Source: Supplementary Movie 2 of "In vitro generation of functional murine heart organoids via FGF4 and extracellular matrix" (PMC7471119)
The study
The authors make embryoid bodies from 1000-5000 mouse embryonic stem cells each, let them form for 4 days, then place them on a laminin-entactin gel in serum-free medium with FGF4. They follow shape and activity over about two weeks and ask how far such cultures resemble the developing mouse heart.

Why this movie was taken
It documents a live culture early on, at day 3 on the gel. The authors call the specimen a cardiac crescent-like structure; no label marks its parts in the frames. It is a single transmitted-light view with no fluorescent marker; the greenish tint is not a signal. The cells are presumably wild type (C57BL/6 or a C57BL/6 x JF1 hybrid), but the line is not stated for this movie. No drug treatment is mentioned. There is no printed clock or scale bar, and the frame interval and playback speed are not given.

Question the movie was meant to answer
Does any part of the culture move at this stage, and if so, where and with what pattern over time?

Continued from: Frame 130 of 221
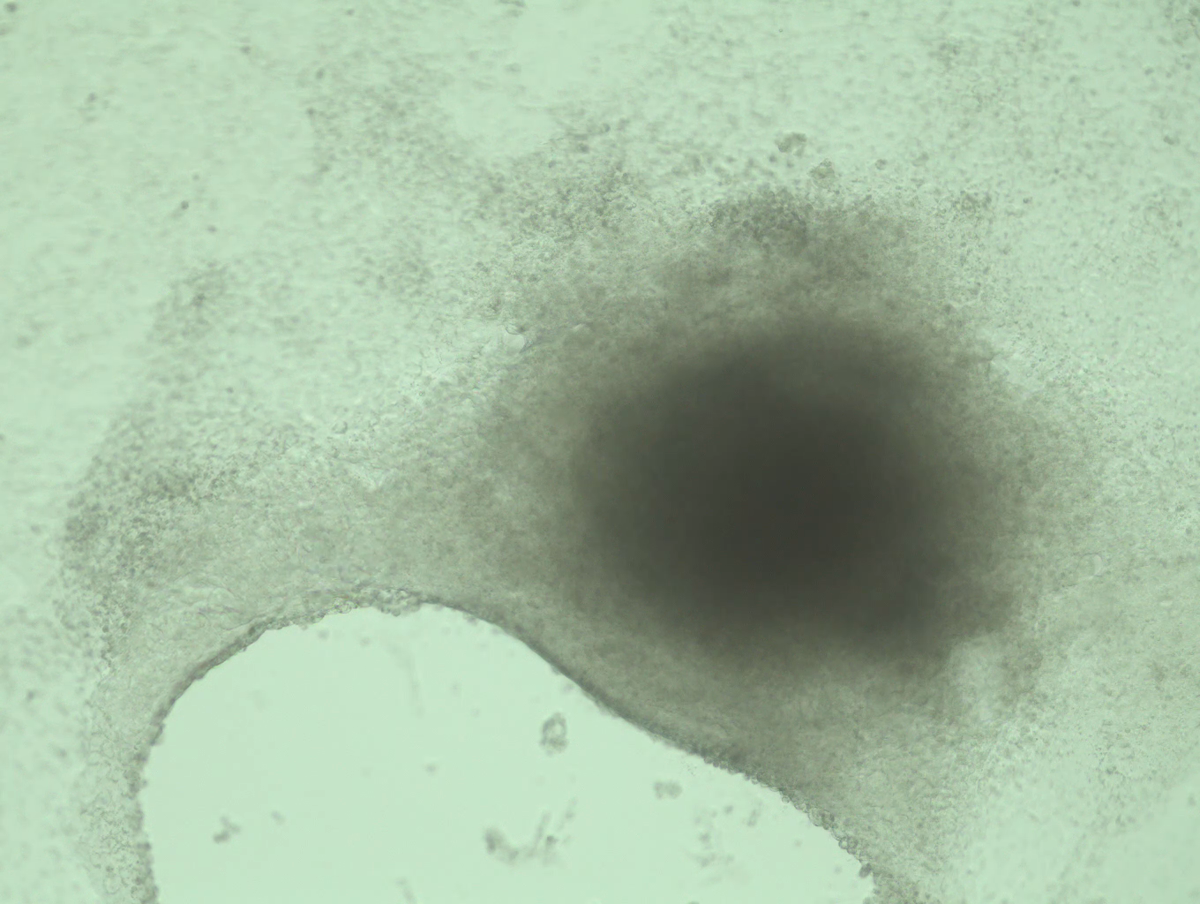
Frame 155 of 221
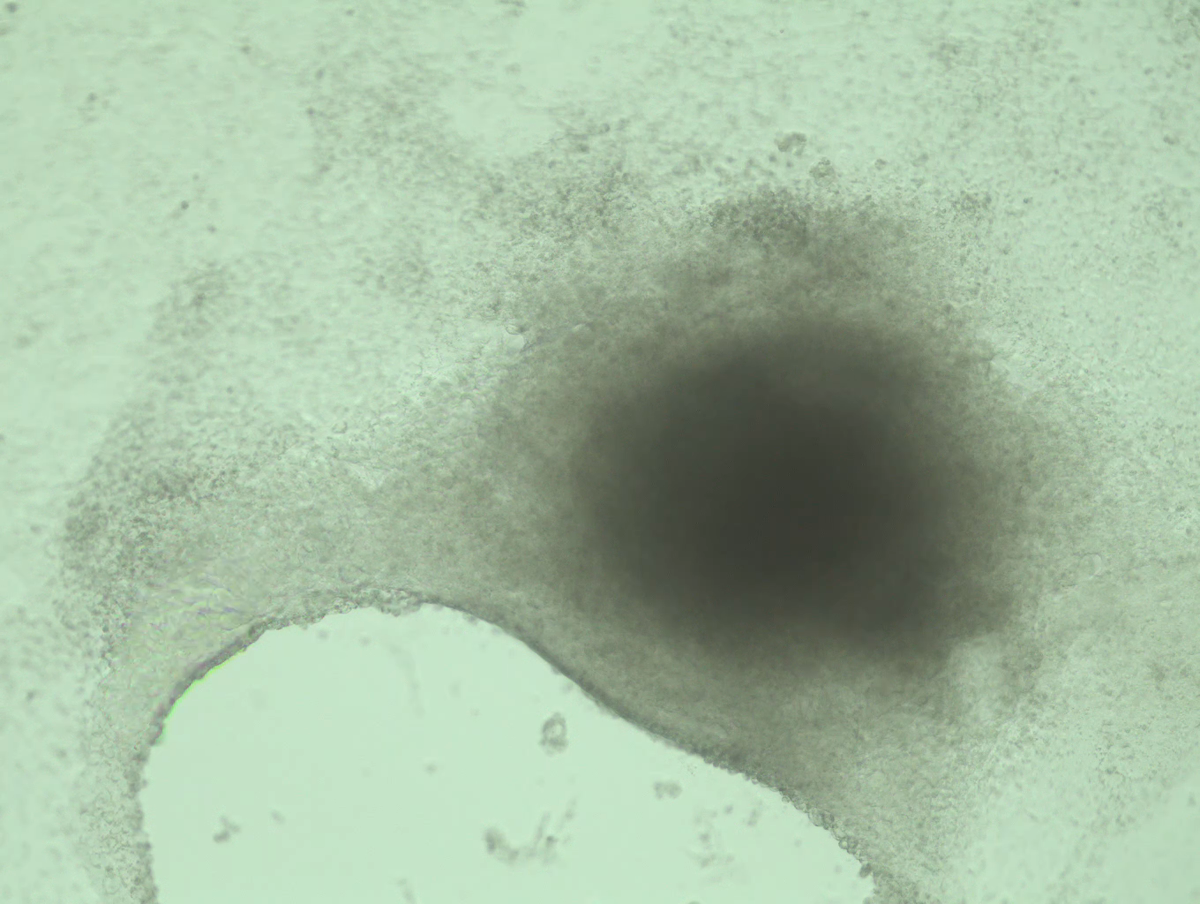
The far patch beats on at its earlier pace. Its margin advances partway at frames 135-140, returns by 141, advances fully, 2-3 pixels, at 147-152 and is back at rest at 153-155. The size of the advance varies probably because each image catches the beat at a different point, not because the cells contract more weakly.

The edge fringe that persists from 143 to 155 therefore covers only three images, relaxed, contracted and relaxed. It shows in the relaxed ones too because the colour channels record different moments of the beat, so its twelve-frame tint sequence is not the length of one beat.

The adjoining sheet converges on the far stretch, and the crest is drawn about a pixel toward it along the margin at 147-152. This places the shortening in the far stretch, with crest tissue being pulled at that moment. Movement spread over so much sheet is hard to explain as flutter of a loose edge.

On the opposite side of the core, one small focus contracts again at 135-140. The border between core and outgrowth shifts about half a pixel at 147-155, as it did at 75-86, through a longer phase than the far patch's. The core and resting margin are unchanged.

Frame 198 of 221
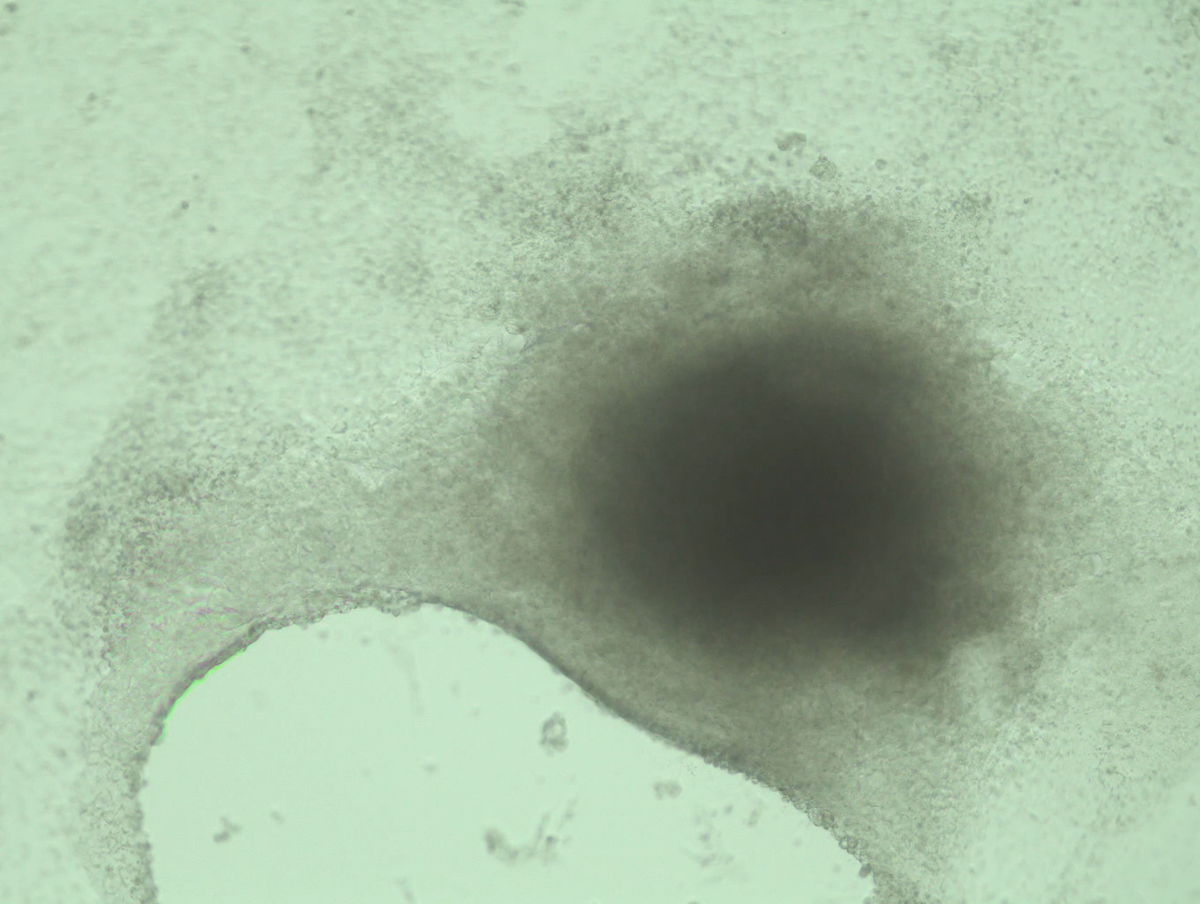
The far patch keeps a regular rhythm, as coupled early cardiomyocytes would if each firing followed a similar recovery. It is caught partly contracted at frames 159-164 and 177-182, fully at 189-194, 2-3 pixels into the gap, and relaxed at 195-198. All its positions since frame 9 fit one repeating cycle of about 14 frames, or 2.3 images. Within that cycle shortening is abrupt and relaxation slower, as in a cardiac twitch. With such sparse images a faster beat could look the same, so 14 frames need not be the true interval.

The quiet stretch at 165-176 is what this sampling predicts, since successive images fall between contractions. The crest shifts toward the gap at 165-170, at its usual place in the cycle. One colour channel runs about half a beat out of step with the others, which is why fringes persist while the margin is at rest.

Across the core, one small focus contracts at 165-170 and its neighbour at 183-188 and 195-198. Neither follows the far patch's rhythm, so whole-culture vibration is unlikely. The repeated strain leaves the resting margin, core and outgrowth without visible lasting deformation.

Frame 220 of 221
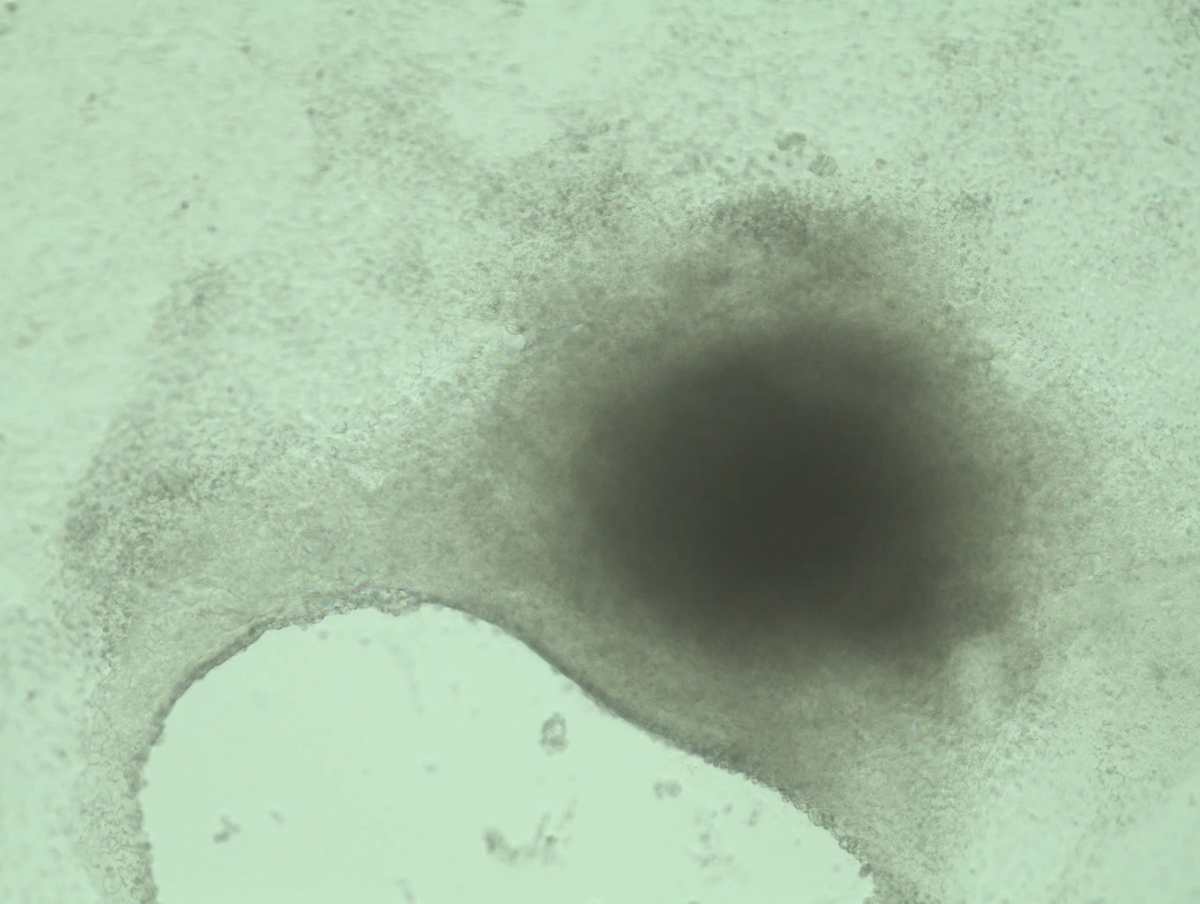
The far patch contracts once more at frames 201-206 and has recoiled by 207, staying close to its resting line to frame 220. This does not show that the cells have stopped. Earlier quiet spells of similar length came from images falling between beats of a steady rhythm, so the patch is probably still firing, with calcium cleared and sarcomeres relaxed at the moments sampled.

At 219-220 the crest shifts about half a pixel toward the gap while the far stretch stays near rest, the position it has taken at the same phase of earlier cycles. This supports a link between the two: shortening spreading along the margin, or elastic rebound after the far stretch relaxes.

A small focus on the opposite side of the core contracts at 207-212, and the border between core and outgrowth shifts at 213-218. Neither coincides with the far patch's contraction, so the culture holds several separately moving sites instead of one synchronous tissue.

The margin, core and outgrowth keep their resting form. Early cardiomyocyte beating remains the likeliest cause, but without a calcium signal, cardiac marker or frame interval, neither the cell type nor the rate is established.

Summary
The thin outgrowth of the attached embryoid body contains a patch that repeatedly shortens and recoils, most likely coupled early cardiomyocytes. In such cells, entering calcium drives actin-myosin shortening; its removal and tissue elasticity restore resting length.

The main patch lies on the gap margin away from the thick core. At each contraction the margin steps 2-3 pixels into the gap, the adjoining sheet converges on it and the crest slides about a pixel toward it. The strain is reversed each time. The margin nearer the core only creeps about a pixel, one way, over the movie.

The picture renews only about every six frames. The far patch's positions fit one steady cycle of about 14 frames, or 2.3 images, so clustered contractions and quiet spells are expected from sampling. Colour fringes arise because one channel runs about half a beat out of step; they are not stages of a beat.

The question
Yes. The far stretch of the margin and its sheet move rhythmically: contracted at frames 9-14, 51-56, 63-68, 93-98, 105-110, 147-152, 189-194 and 201-206, partly at several others, and relaxed between. At least two small foci in the outgrowth across the core, and probably the border between core and outgrowth, also move, by half to one pixel and on different images.

A wide convergent movement argues against edge flutter and against passive pulling from the core. Early beating is the likeliest cause, but no marker identifies the cells. Frame timing is unknown and a faster beat could alias to 14 frames, so the true rate is not established. Movement inside the opaque core cannot be excluded.

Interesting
First, the far patch's apparent episodes recur every 42 frames and seem to lengthen. Three cycles nearly equal seven images, so a steady beat slipping slowly against the sampling explains both without bursts. Confidence is high for the steady fit, low for the true interval. High-speed imaging with a calcium indicator would settle it.

Second, the crest shifts toward the gap, with sheet converging on it, at a fixed phase of the far patch's cycle (27-32, 39-44, 81-86, 123-128, 165-170 and 219-220). Shortening may travel along the margin. The abrupt rise and slower fall of the cycle favour far stretch before crest, but aliasing could reverse that order, and elastic rebound is possible. Confidence is high for the locking, low for conduction. Voltage mapping, then gap-junction block, would test it.

Third, the foci across the core contract on different images from each other and show no sign of the far patch's cycle; the border shifts for about twelve frames at a time (75-86, 147-158, 213-218). In mouse embryos beating also begins in discrete foci of the crescent, but those generally share one rate (PMC5059139). The day 3 culture may hold several islands not yet coupled. Confidence is moderate for the foci, lower for the border, as the movements are below one pixel. Calcium imaging of the whole field, then staining for cardiac troponin and connexins, would show whether they are cardiomyocytes and whether they are joined.

